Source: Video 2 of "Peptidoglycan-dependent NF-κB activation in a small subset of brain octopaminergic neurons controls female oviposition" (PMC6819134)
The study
The authors ask which neurons of the adult female fly link exposure to peptidoglycan, a bacterial cell wall component, to egg-laying behaviour, using genetic intersection, egg counts and calcium imaging.

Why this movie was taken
It is the peptidoglycan recording of an in vivo pair; a separate movie shows the control, Ringer's saline. A live, mated female (5-7 days old, Tdc2-Gal4/UAS-GCaMP6s) is fixed with the head capsule opened, and the region of the VM II/VM III octopaminergic sub-clusters is viewed. GCaMP6s, a calcium indicator (brighter when calcium is higher), is expressed in Tdc2 neurons. Widefield fluorescence, 25x water objective, one image every 500 ms. Peptidoglycan in Ringer's is added to the exposed brain during recording (final 100 µg/mL); the methods give 70-100 images before and 160 after, but this file has 102 frames, so the frame of addition is not known. The black-blue-green display appears to be a false-colour intensity scale, not explained in the paper. No scale bar or clock.

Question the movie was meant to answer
Does the calcium signal of these neurons change when peptidoglycan is applied to the brain, and if so how and over what time?

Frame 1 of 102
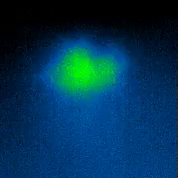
The cells in view are octopaminergic neurons of the VM II/VM III sub-clusters, ventral midline groups in the fly brain. They express Tdc2, the enzyme that turns tyrosine into tyramine, the precursor of octopamine. In flies, octopamine promotes ovulation and egg release, and receptors in the oviduct epithelium are required for egg-laying. The Tdc2 neurons known to innervate the reproductive tract sit in the abdominal ganglion of the ventral nerve cord (PMC11327148), so these brain cells would probably influence egg-laying through other neurons. When such neurons fire, voltage-gated channels admit calcium, which drives transmitter release and brightens GCaMP6s. Earlier work found that peptidoglycan lowers egg-laying through NF-κB signalling in octopaminergic neurons (PMC5365318). This experiment asks whether peptidoglycan reaching the brain also changes their calcium within seconds to minutes, which would be fast for a response that needed new transcription.

At the start, the neurons already give a strong GCaMP6s signal, in a compact, two-lobed group with its brightest part in the larger lobe. The lobes probably contain several overlapping cell bodies, which widefield imaging cannot separate; the weaker glow around them is probably out-of-focus neurites and scattered light. The signal fits neurons with appreciable resting calcium, perhaps from spontaneous firing, but abundant indicator or stacked cells would look similar. One frame therefore gives only a reference level, and whether peptidoglycan is already present is unknown.

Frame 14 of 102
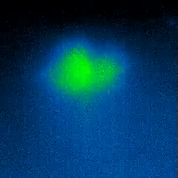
The neurons hold their high calcium, with no burst and no real rise. The larger lobe's core stays at the same level throughout, and the slight strengthening of the smaller lobe is no greater than the brightening of the tissue far from the cells, by about a tenth. Measured above their surroundings, the cells are level to very slightly weaker. If file frames match acquired images, this takes about 6.5 s. A synchronized burst would probably have made GCaMP6s rise clearly within a second or so and decay over seconds, and no such transient appears. A steady signal fits resting calcium or ongoing, unsynchronized firing, because the slow indicator and overlapping cells would blend individual spikes into a smooth level.

The glow also reaches slightly farther beneath the cluster, where neurites might leave the cell bodies, but it belongs to the same general brightening, so it is more likely changing background light than calcium in the neurites. So far nothing shows a clear response to peptidoglycan. This stretch is best treated as a provisional baseline, with cells steadier than the light around them.

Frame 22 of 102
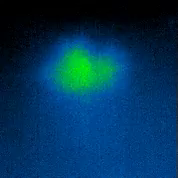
The neurons' calcium signal turns modestly downward, and both lobes weaken together. Most of the loss comes early, within about 1.5 s, and the cells then sit at the lower level for the rest of this roughly 4 s interval, if file frames match acquired images. The strongest zone of the larger lobe loses intensity, the smaller lobe fades, and the extension beneath the cluster, possibly neurites, largely drops out.

The tissue around the cells dims too, but only about half as much as the larger lobe's core. So general dimming explains part of the fall, and the rest, about 5% of the core's excess over its surroundings and a little more in the smaller lobe, is specific to the cells. One explanation is that they are firing less: with fewer calcium channels opening, pumps and exchangers clear calcium faster than it enters, and GCaMP6s dims over about a second. A shared loss of excitation or a shared inhibitory input could affect both lobes at once. Peptidoglycan could be the cause, but its arrival cannot be placed here. Substantial signal remains, so the cells have not clearly fallen silent; a sustained further fall would strengthen the case for a response.

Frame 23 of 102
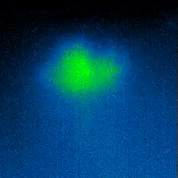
The neurons brighten in a single frame, about 0.5 s if file frames match acquired images, but this is not a calcium response of their own. Both lobes gain about the same amount of light as tissue far from them, so they stand out from their surroundings no more than before. The lobes keep their place and outline.

A synchronized burst could begin to raise GCaMP6s this quickly, through calcium entering as the cells fire, but it should lift the cell bodies well above the tissue around them. An equal gain everywhere is better explained by a change in background light, for instance from the illumination or a disturbance of the bath. Adding the peptidoglycan solution could cause such a disturbance, but this frame alone cannot identify it. The extension that reappears beneath the cluster belongs to the same general brightening. The cells' own signal therefore keeps the small loss described before, and this step is not evidence for activation.

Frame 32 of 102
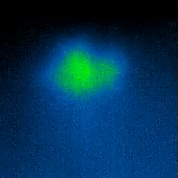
The neurons dim gradually over about 4.5 s, if file frames match acquired images, but their own calcium signal does not fall. The tissue far from the cells loses more light than the lobes do, so the cells end standing out as much as at frame 23, or slightly more. What fades is the general brightening that came with that frame.

A calcium loss from reduced firing would dim the cell bodies more than their surroundings, and here the reverse happens. A return of background light after a brief disturbance of the bath or illumination fits better. The extension beneath the cluster, possibly neurites, fades with the surroundings and so says little about neurite calcium. The lobes hold their shape and place, so a large movement is unlikely. The neurons therefore still hold most of their early signal, with no sign that an inhibition has begun in this interval.

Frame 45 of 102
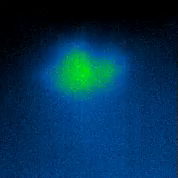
The neurons' own calcium signal now rises and falls, while the tissue far from them stays almost constant. The larger lobe's core gains for about 2 s, holds for about 2.5 s, then drops within about 1.5 s to below where it began, if file frames match acquired images. The smaller lobe follows with smaller changes, roughly in proportion to its weaker signal. The swing is modest, with the core's excess over its surroundings up about 4% and then down about 8%.

Because the background is steady and the lobes keep their place and sharpness, this is better evidence of a change inside the cells than the earlier changes shared with the whole field. Calcium entry may briefly outpace pumps and exchangers as firing increases, then fall behind as it slackens, and GCaMP6s could follow at this pace. Both lobes changing together suggests shared input, or a shared change in excitability. The fall at the end could be the return of a spontaneous swing or the start of inhibition by peptidoglycan; the frame of addition is not marked. The cells still hold a strong signal.

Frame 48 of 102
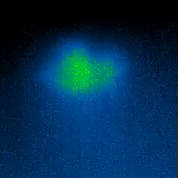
The neurons' calcium signal keeps slipping, with the clearest loss at the end of this interval, about 1.5 s if file frames match acquired images. The peak of the larger lobe dims, the smaller lobe weakens with it, and the signal at the lower edge of the cluster, where neurites may leave the cell bodies, retreats. The tissue around the cells dims about half as much as the core, so much of the fall belongs to the cells. It continues the drop that began about 1.5 s earlier, and the core now stands above its surroundings by about a seventh less than before that drop.

This pace is compatible with GCaMP6s releasing calcium after firing drops, as pumps and exchangers lower calcium in both lobes together. Reduced shared excitation, or inhibition in which peptidoglycan takes part, could do this. The lobes barely move, which argues against a large sideways shift, though less background light contributes. Because the cells recovered from an earlier loss of nearly this kind, this one becomes evidence for inhibition only if their excess over the surroundings stays low. The cells still hold a strong signal.

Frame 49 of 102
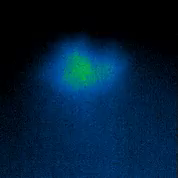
The octopaminergic neurons dim abruptly, but so does everything else by the same amount, so this largest single-frame change is not a drop in their calcium. Both lobes, the tissue beneath them and the tissue far from them each lose nearly equal light, and the cells stand above their surroundings as much as one frame earlier. The strongest zone seems to vanish and the smaller lobe to sink only because a shared layer of light has been removed; both lobes stay in place and equally sharp.

Neurons losing calcium would dim far more than distant tissue, a general loss of illumination would dim the bright core most, and defocus would blur the lobes. None of these is seen. GCaMP6s also often needs half a second to a couple of seconds to lose half its signal, judging from mouse cortex (PMC4177405). A sudden change in background light is the best explanation, for instance when solution enters the bath. The Ringer's recording has its own abrupt, field-wide disturbance almost midway through the file, so this is probably the moment of addition, although nothing marks it. The cell-specific decline of the preceding seconds is therefore separate from this step and came before it.

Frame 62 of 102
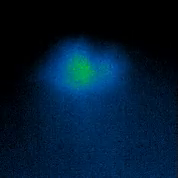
The octopaminergic neurons make a brief extra dip after the abrupt dimming and then hold steady. Within about 1 s both lobes lose more light than the tissue around them, and the larger lobe's excess over its surroundings falls to its lowest so far. Over the next few seconds it returns to about the level just before the abrupt dimming or slightly above, and the smaller lobe recovers too, if file frames match acquired images. The distant tissue stays dark, so most of the lower raw brightness is still lost background light.

The dip and recovery are specific enough to the cells, and slow enough for GCaMP6s, to be a short fall in calcium as firing pauses and resumes; a mechanical disturbance from solution entering could do the same or briefly shift the tissue. After it, the cells stand out about a tenth less than they did around frame 40. That smaller, lasting difference, rather than the large drop in brightness, is the part that could be reduced firing. It began before the abrupt dimming, so blaming peptidoglycan would require that it had already arrived. The remaining signal shows that the indicator is still bright, not that the cells are firing.

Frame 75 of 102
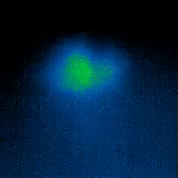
The octopaminergic neurons look brighter, but they show little recovery of calcium. For about 2.5 s they stay level, then over roughly 3 to 3.5 s, if file frames match acquired images, the lobes and the tissue far from them gain almost equal light. The larger lobe's core gains at most slightly more than its surroundings, and the smaller lobe no more than the tissue near it.

Resumed firing would bring calcium into the cell bodies and raise them well above the tissue around them, which is not seen. A partial return of the background light lost at frame 49 explains nearly all of the change; active out-of-focus neurites could contribute, but would not be expected to brighten the whole field evenly. So the neurons neither reactivate nor fall further here. They hold the slightly reduced excess reached after the brief dip, which still allows a small, lasting fall in calcium but neither strengthens nor reverses it.

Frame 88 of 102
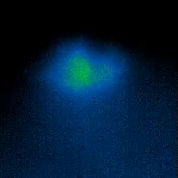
The octopaminergic neurons dim gradually over about 6.5 s, if file frames match acquired images, again nearly in step with the tissue far from them. The core of the larger lobe loses only slightly more light than its surroundings and the smaller lobe no more than its own, while both keep their place. So the general brightening that ended by frame 75 is fading, and the cells' calcium changes little.

A real loss through reduced firing would have pulled the lobes down toward their surroundings. The core's excess falls by only a few per cent, which could be slightly less calcium entry but is close to the variation already seen. Slow change in background light is enough for the rest. Bleaching is less likely, because cells in the Ringer's recording keep a nearly constant signal under the same protocol.

The cells still stand out less than early in the recording, by roughly an eighth to a seventh. That is compatible with a modest inhibition, but the neurons are not clearly silenced.

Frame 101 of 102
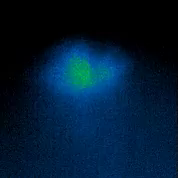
The octopaminergic neurons hold a steady calcium signal for the last 6.5 s, if file frames match acquired images. The core of the larger lobe flickers around one level and is only slightly dimmer at the end, as is the tissue around it, while the smaller lobe stays weak but unchanged against its surroundings.

A plateau means calcium entry and removal are roughly balanced. Taken against their surroundings, both lobes end about 15% below the start, and roughly a tenth below the level near frame 40. Most of the much larger fall in raw brightness is shared by the whole field and does not report calcium. If the cell-specific part is real, the cells may be firing somewhat less and releasing less octopamine, which would fit reduced egg-laying, but neither is measured here.

The movie therefore shows a small, uneven decline of the cells' own signal and no sustained activation. Cells given only Ringer's keep theirs almost constant, which favours a real change over bleaching, although one control fly cannot settle it and the time of addition is unmarked.

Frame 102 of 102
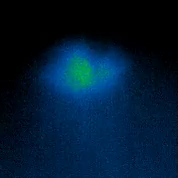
The octopaminergic neurons show no clear calcium change in this last step, about 0.5 s if file frames match acquired images. The core of the larger lobe looks slightly stronger and the smaller lobe stays weak, but the difference is no larger than the recent flicker and too brief to count as renewed firing. Calcium entry and removal therefore still appear roughly balanced, and the plateau holds to the end.

The cells end with a slightly smaller GCaMP6s signal above their surroundings than early on, as partial inhibition by peptidoglycan would predict, but they keep a strong measurable signal and are not shown to be silent. Whether any inhibition is direct or comes through their inputs cannot be told from this recording.

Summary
Octopaminergic neurons of the VM II/VM III sub-clusters make octopamine, which is known from other work to promote ovulation and egg release; the Tdc2 neurons that innervate the reproductive tract lie in the abdominal ganglion (PMC11327148), so these brain cells probably act through others. Firing admits calcium, pumps and exchangers remove it, and GCaMP6s reports the balance. Times assume 0.5 s per file frame and would be longer if the file was subsampled.

The neurons begin with a strong signal in both lobes, probably several overlapping cells. Two kinds of change follow. The whole field, cells and distant tissue alike, brightens at frame 23 (11 s), loses a nearly equal amount of light everywhere at frame 49 (24 s), brightens partly by frame 75 (37 s) and dims again by frame 88. These are changes in background light. The cells' own signal, measured above their surroundings, slips between frames 15 and 22, recovers by about frame 37 (18 s), falls from frame 43 to 48 (21 to 23.5 s), dips briefly near frame 51, then partly recovers and holds to frame 102, about 15% below the start.

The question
The movie answers the question partly. Most of the striking fall in brightness is not calcium, because distant tissue loses as much light in the same half second. A smaller, cell-specific decline remains: the lobes stand about 15% lower at the end than at the start and roughly a tenth lower than around frame 40, with no sustained activation and no silencing. In the Ringer's recording the cells' excess stays constant to within a few per cent, apart from a brief field-wide disturbance at its frames 44 to 45, so bleaching alone is unlikely. This fits modest inhibition by peptidoglycan within tens of seconds. Cause and latency remain uncertain: addition is unmarked, and if the step at frame 49 is the addition, the decline began about 3 s before it. In the paper's isolated-brain recordings, VM III cells given peptidoglycan dim progressively against a steady background while Ringer's cells do not, which supports inhibition more clearly. Several animals and background-corrected traces aligned to addition are needed. Egg-laying is not measured here.

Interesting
The cells' own signal rises and falls between frames 33 and 48 while the tissue far from them is nearly steady for most of that time. This could be spontaneous, shared firing changes, or the onset of inhibition. Confidence is moderate that the cells change and low for the cause. A calcium-insensitive red marker in the same neurons and a recorded time of addition would separate these.

The smaller lobe seems to fade into its surroundings while the larger keeps a core, which might suggest greater sensitivity to peptidoglycan. Both lobes in fact lose a similar fraction of their excess, and the smaller merely started weaker. Shared input or a similar direct effect is therefore more likely; confidence is moderate. Blocking synaptic transmission, or removing peptidoglycan sensors from single cells, would tell the two apart.

The signal is strong from the first frame, perhaps from tonic firing that peptidoglycan could reduce. Confidence is low, since abundant indicator looks similar and peptidoglycan might already be present. Recording spikes before and after addition, or imaging with tetrodotoxin, would test it.

